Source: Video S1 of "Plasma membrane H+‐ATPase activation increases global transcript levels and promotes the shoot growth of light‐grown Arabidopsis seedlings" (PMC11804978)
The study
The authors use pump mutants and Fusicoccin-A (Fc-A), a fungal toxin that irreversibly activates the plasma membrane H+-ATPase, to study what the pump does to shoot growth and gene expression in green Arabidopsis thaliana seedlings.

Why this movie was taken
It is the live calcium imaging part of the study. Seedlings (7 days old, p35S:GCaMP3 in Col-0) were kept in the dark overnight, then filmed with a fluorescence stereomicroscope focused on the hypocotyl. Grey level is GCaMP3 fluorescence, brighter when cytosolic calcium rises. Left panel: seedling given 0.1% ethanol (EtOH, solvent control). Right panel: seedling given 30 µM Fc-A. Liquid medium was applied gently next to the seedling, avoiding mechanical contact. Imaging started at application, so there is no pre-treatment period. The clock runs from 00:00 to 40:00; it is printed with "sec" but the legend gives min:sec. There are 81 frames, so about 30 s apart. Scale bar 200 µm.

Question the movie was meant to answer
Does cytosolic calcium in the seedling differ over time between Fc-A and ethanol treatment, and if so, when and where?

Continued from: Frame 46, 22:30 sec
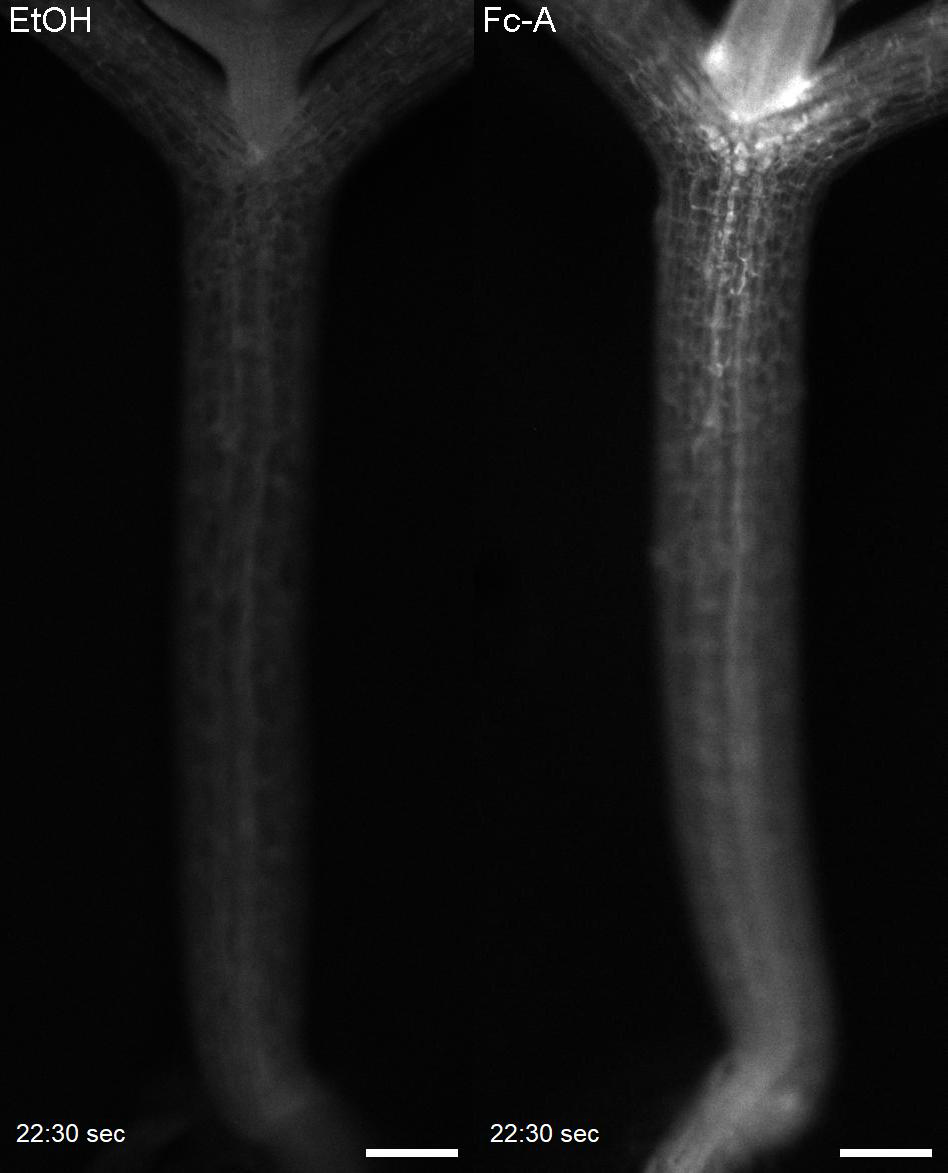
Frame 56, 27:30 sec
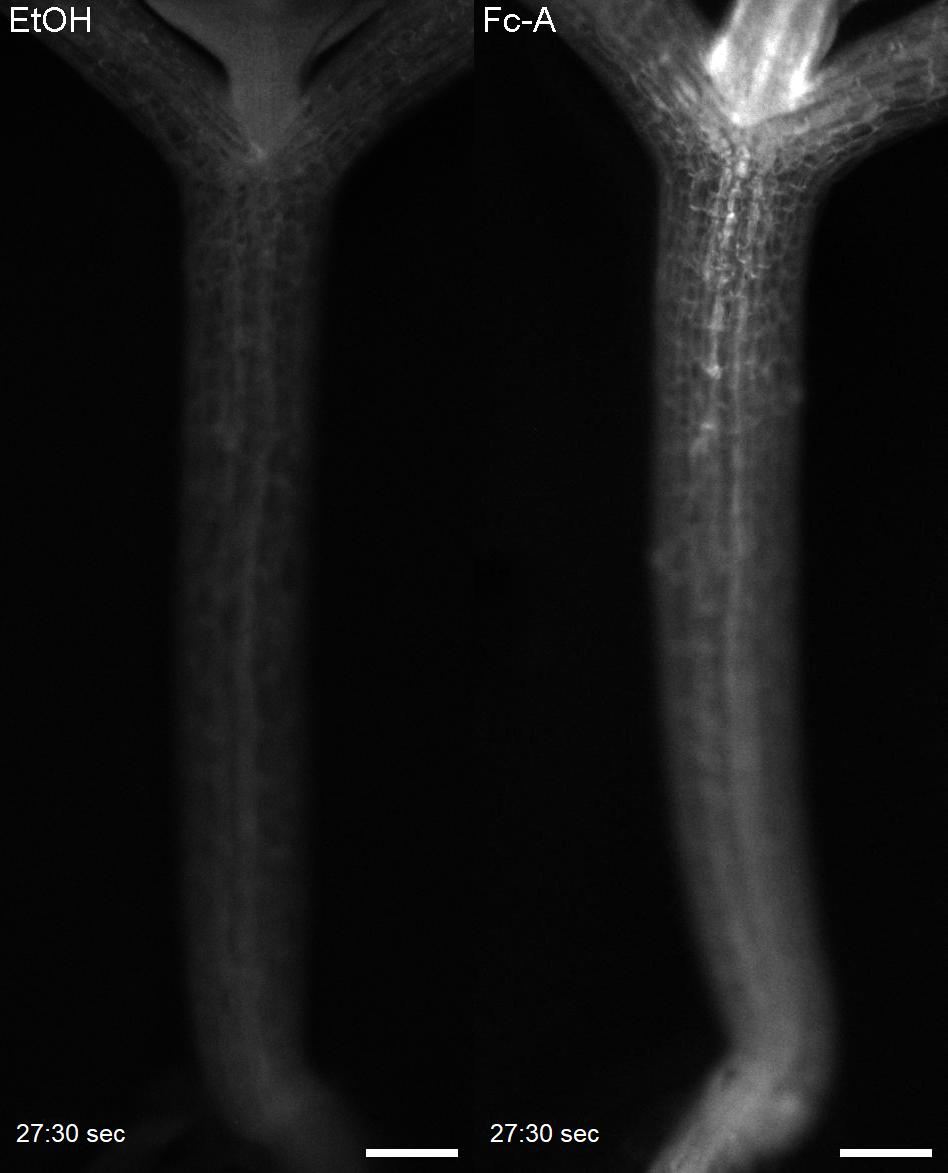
One Fc-A petiole base is partly recovering from its calcium rise, while the rest of the node stays high. The petiole-base cells peak at about twice their starting level at 23:00-24:00 and fall back by 26:00, but only to about 1.6 times it, still above where they stood at 20:00. Because their outlines remain sharp, this looks like a real decline, probably with Ca2+-ATPases and exchangers outpacing entry as channels close. The central node cells hold near twice their starting level. A transient has therefore ridden on a step that persists.

The young leaf blades hold steady until about 26:00 and then brighten abruptly by about 15% by 27:30, perhaps as entry begins in new cells. At 27:30 the vascular-file stretch about 0.5 mm below the node flares for a single frame, with another segment near 0.65 mm. The first is the stretch that flared at 08:00, 12:00-12:30 and 18:00-19:00, so it is probably firing repeatedly.

The slow rise goes on. The upper hypocotyl moves from about 62% to 75% above its start and the lower third from 17% to 23%, while the ethanol hypocotyl gains only a few percent, so the shoot end leads the response but no longer contains it.

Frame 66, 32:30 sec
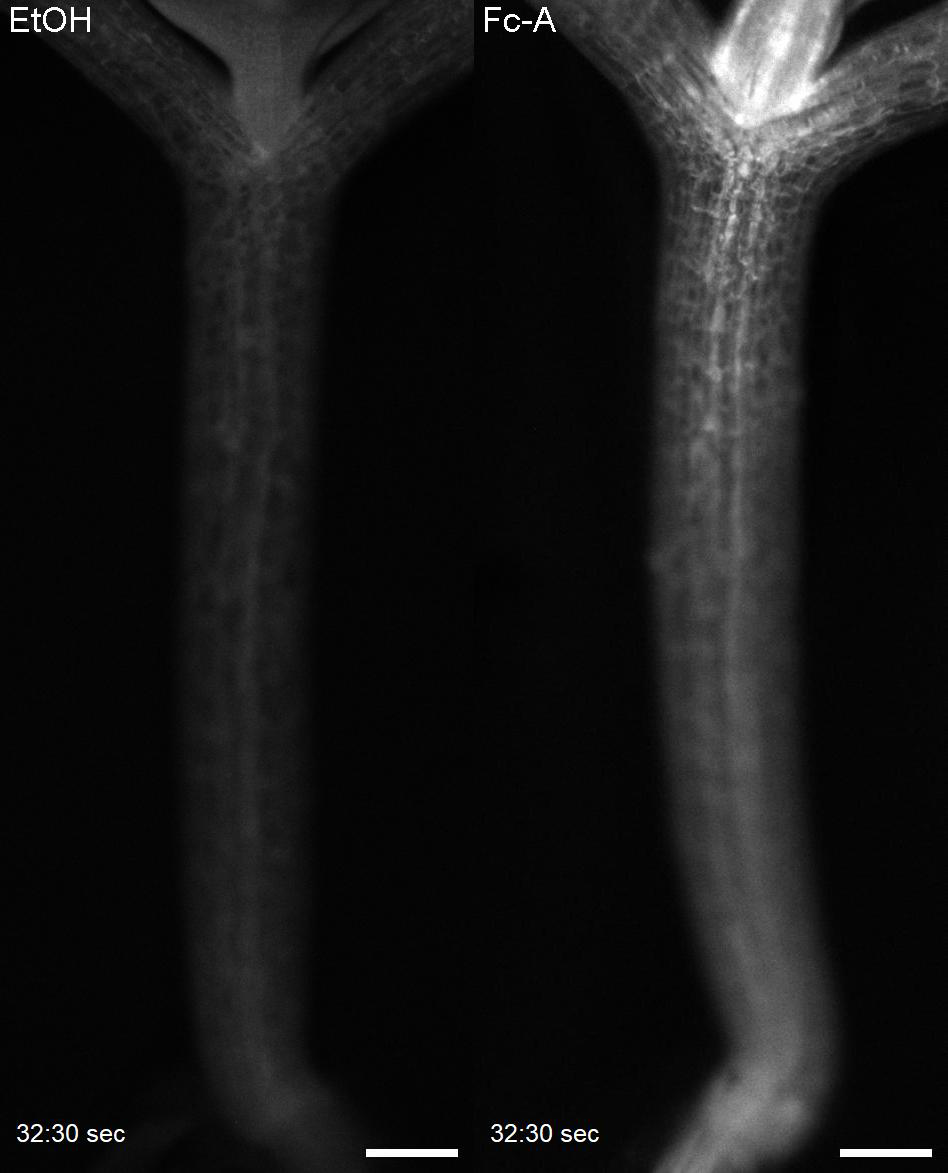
Cytosolic calcium in the Fc-A shoot end now rises and falls in separate small groups of cells rather than as one advancing wave, on a level that stays raised. The upper-hypocotyl segments that flared at 27:30 are already dimmer by 28:30, with no bright front below them. On the neighbouring strand, the curved group about 0.35 mm below the node brightens at 31:00-31:30 and fades by 32:30. This group also pulsed near 15:00 and 22:30, so it is probably an excitable patch firing every seven or eight minutes. Its neighbours keep similar sharpness, which favours a calcium pulse over movement.

At the apex, the petiole-base cells climb again from about 28:00 and peak at 31:00-32:00, back near twice their starting level, while one of the two leaf-base spots weakens. Lasting pump activation could keep driving calcium in whenever channels reopen, with Ca2+-ATPases and exchangers restoring it between episodes. A pH effect on GCaMP3 would less easily explain such brief, cell-specific pulses.

The slow rise continues, to about 84% above the start in the upper hypocotyl and 27% in the lower third. The ethanol hypocotyl stays near its plateau and shows few comparable pulses.

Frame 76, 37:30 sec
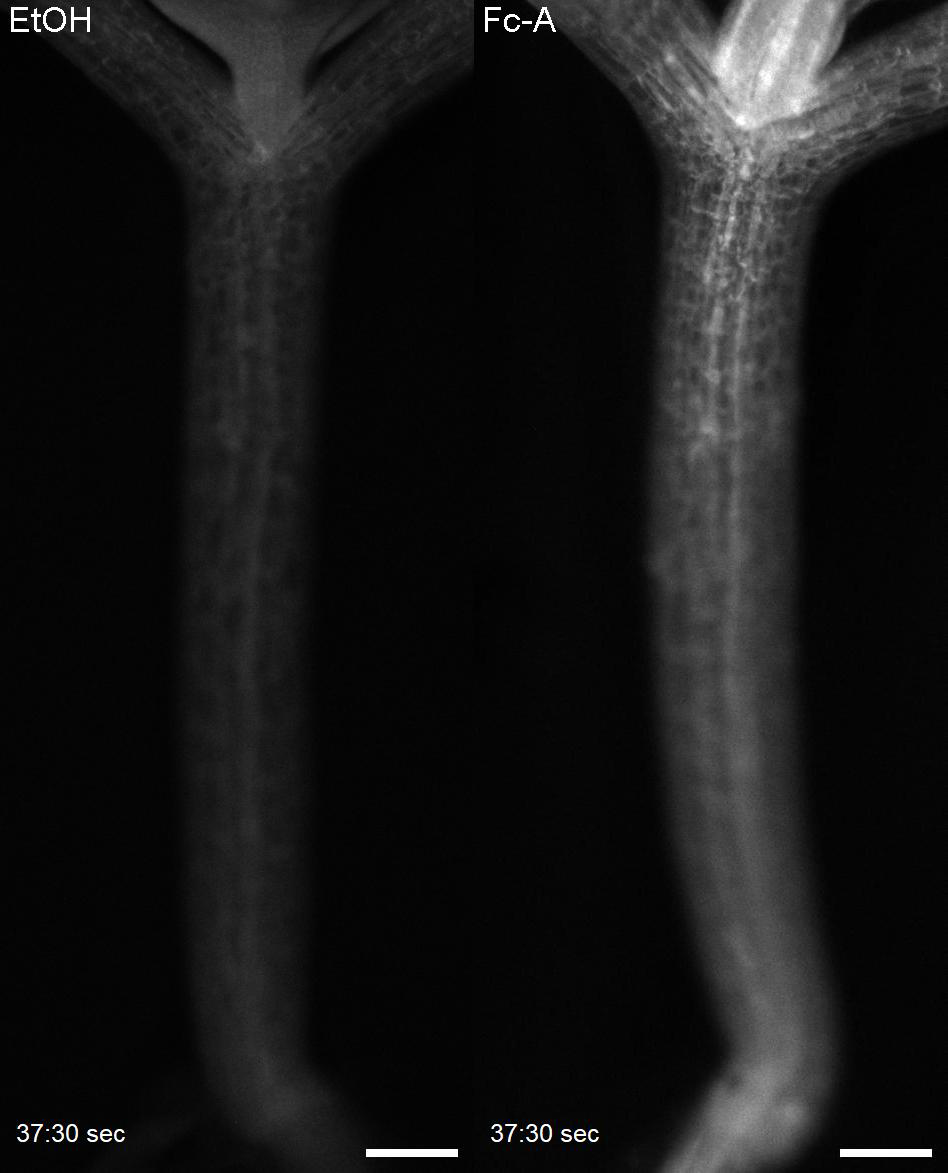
Brief, local calcium pulses continue in the Fc-A upper hypocotyl while the apex quiets again. One strand brightens about 0.3 mm below the node at 33:30 and has largely faded by 35:00. The curved group on the neighbouring strand, about 0.35 mm down, then brightens around 36:00, peaks at 36:30 and loses its signal by 37:30. It is the same patch that pulsed near 15:00, 22:30 and 31:00, so repeated firing is now well supported. Nearby outlines stay fairly sharp, which argues against focus alone.

Petiole-base cells fall from their second peak, to about 1.7 times their starting level by 36:00, and the young leaves weaken slightly, so that episode is again a transient on a raised level. With pumps locked on, the inward pull on calcium probably persists, leaving channel opening and Ca2+-ATPase or exchanger recovery to set the timing of each pulse. In guard cells, hyperpolarisation-activated calcium channels close as cytosolic calcium rises (PMC7312177), a feedback that could end each pulse here too.

The slow rise nearly pauses. The upper hypocotyl holds around 80-85% above its start and the middle and lower parts gain only a few percent. The ethanol hypocotyl remains at its plateau.

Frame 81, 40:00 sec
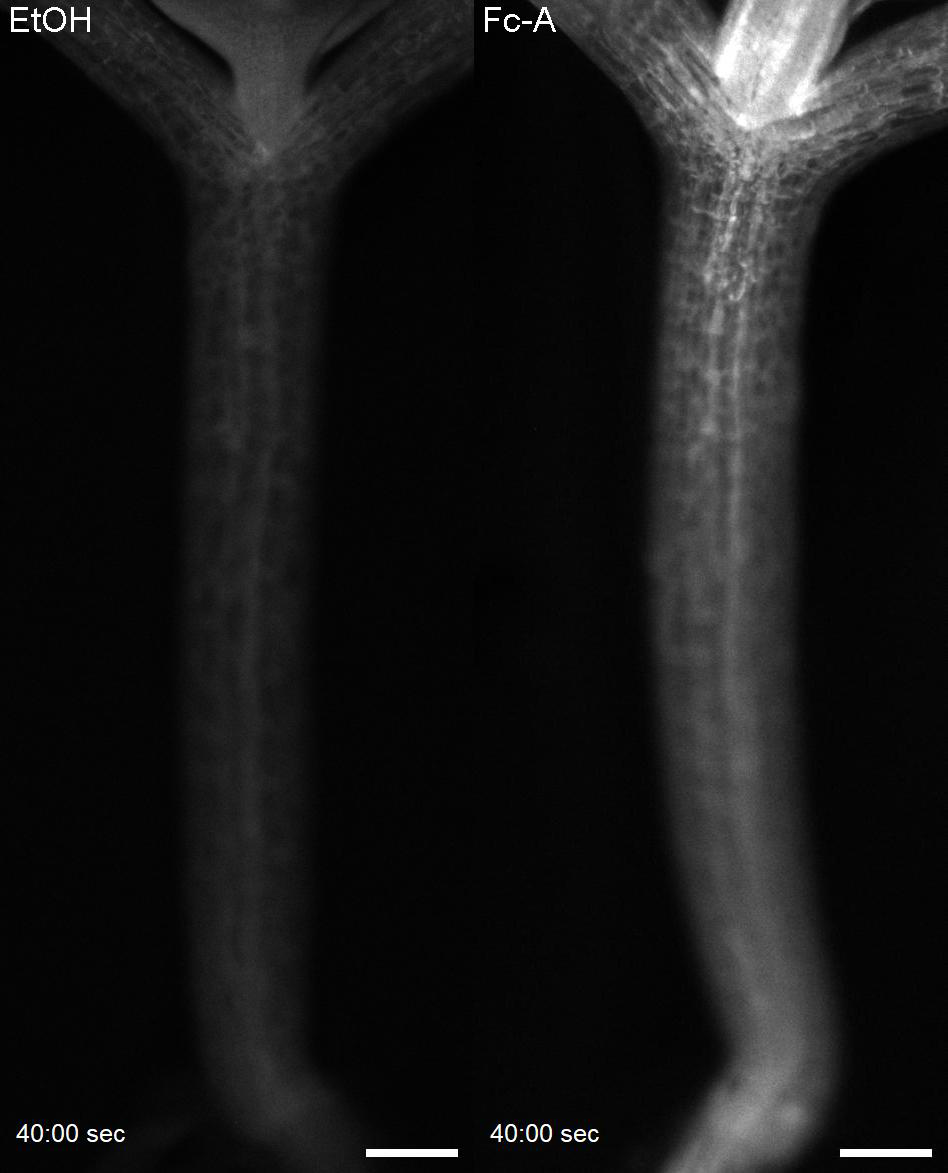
The Fc-A seedling ends the recording with cytosolic calcium raised along its hypocotyl and still pulsing at the shoot end. Cells on one upper-hypocotyl strand, about 0.2 mm below the node, brighten at 38:00 and soon weaken. From 38:30 the curved group roughly 0.3-0.4 mm down lights up again, starting at its upper end and standing out lower down at 40:00. This is the patch that pulsed near 15:00, 22:30, 31:00 and 36:30, so its last intervals may be shortening. Local downward recruitment over about 0.1 mm in under two minutes suits slow cell-to-cell triggering, though independent pulses could look similar.

The young leaves and leaf-base spots brighten again, probably as calcium entry resumes there under sustained hyperpolarisation. The upper hypocotyl finishes about 90% above its start, the middle 55% and the lower third 32%. The ethanol hypocotyl finishes at about 67%, 40% and 21%, but gained nearly all of this before 15:00.

Across the movie, the Fc-A seedling thus shows a slow rise along the whole hypocotyl, strongest and earliest near the shoot, with repeated local pulses on top. The control's early rise, one seedling per treatment and GCaMP3's pH sensitivity limit how firmly the pump can be credited.

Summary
Plasma membrane H+-ATPases export protons, acidifying the wall and hyperpolarising the membrane. This strengthens the inward pull on calcium, but cytosolic calcium rises only if channels open faster than Ca2+-ATPases and exchangers clear it. Fc-A is known to lock the pump on (PMC8470340). Both hypocotyls first brighten from about 05:00, the ethanol control more steeply, perhaps from light after darkness or from wetting. The control then levels off by 15:00. The Fc-A hypocotyl keeps climbing to the end, earliest and most near the shoot (about 90% above its start), later and less at the base (about 32%). On this slow rise, single cells pulse from 08:00 onward, leaf-base spots brighten at 16:00-17:30, and from 21:00 the node and petiole bases step up. One petiole base relaxes and rises again near 31:00, while the central node stays high. A brief brightening at the hypocotyl-root junction before 02:00 could be wetting or movement.

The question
Largely answered for these two seedlings. Calcium signal differs clearly after about 15:00. From then to 40:00 the Fc-A hypocotyl gains about 45% near the shoot and 28% toward the root, while the ethanol hypocotyl gains only about 3% at either end and 8% in its middle. Compare 07:30 (both rising), 17:30 (control flat, Fc-A leaf-base spots), 22:30 (Fc-A node) and 40:00. Before 15:00 the broad rise is shared, so it cannot be credited to Fc-A. Local pulses in the upper hypocotyl are also many times more frequent with Fc-A. The movie cannot firmly assign this to the pump: it shows one seedling per treatment, unequal starting brightness, no pre-treatment baseline, drift that leaves the control's cells less sharp later, and a reporter that is also pH-sensitive.

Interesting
1. A small cell group about 0.3-0.4 mm below the node pulses near 15:00, 22:30, 31:00, 36:30 and 40:00, and a vascular-file stretch at 0.5 mm flares at 08:00, 12:00-12:30, 18:00-19:00 and 27:30. They may be excitable cells firing whenever channels reopen under sustained hyperpolarisation. Confidence is moderate. Test with confocal tracking, a ratiometric sensor and the channel blocker La3+.

2. The ethanol hypocotyl brightens by about 60% near the shoot between 05:00 and 15:00. Blue excitation after a dark night may raise calcium through phototropins, as blue light does in other seedling experiments (PMC4915525); wetting or an optical change could also contribute. Confidence is high for the rise, low for its cause. Test with untouched seedlings, phot1 phot2 mutants and a longer pre-treatment recording.

3. The slow Fc-A rise is graded from shoot to root. Toxin may enter more easily near the young leaves, or cells there may have more pumps and permissive channels. Confidence is moderate for the gradient, low for its cause, and slow cytosolic pH change could mimic it. Test with local Fc-A application and a pH sensor beside the calcium sensor, using pump mutants as controls.

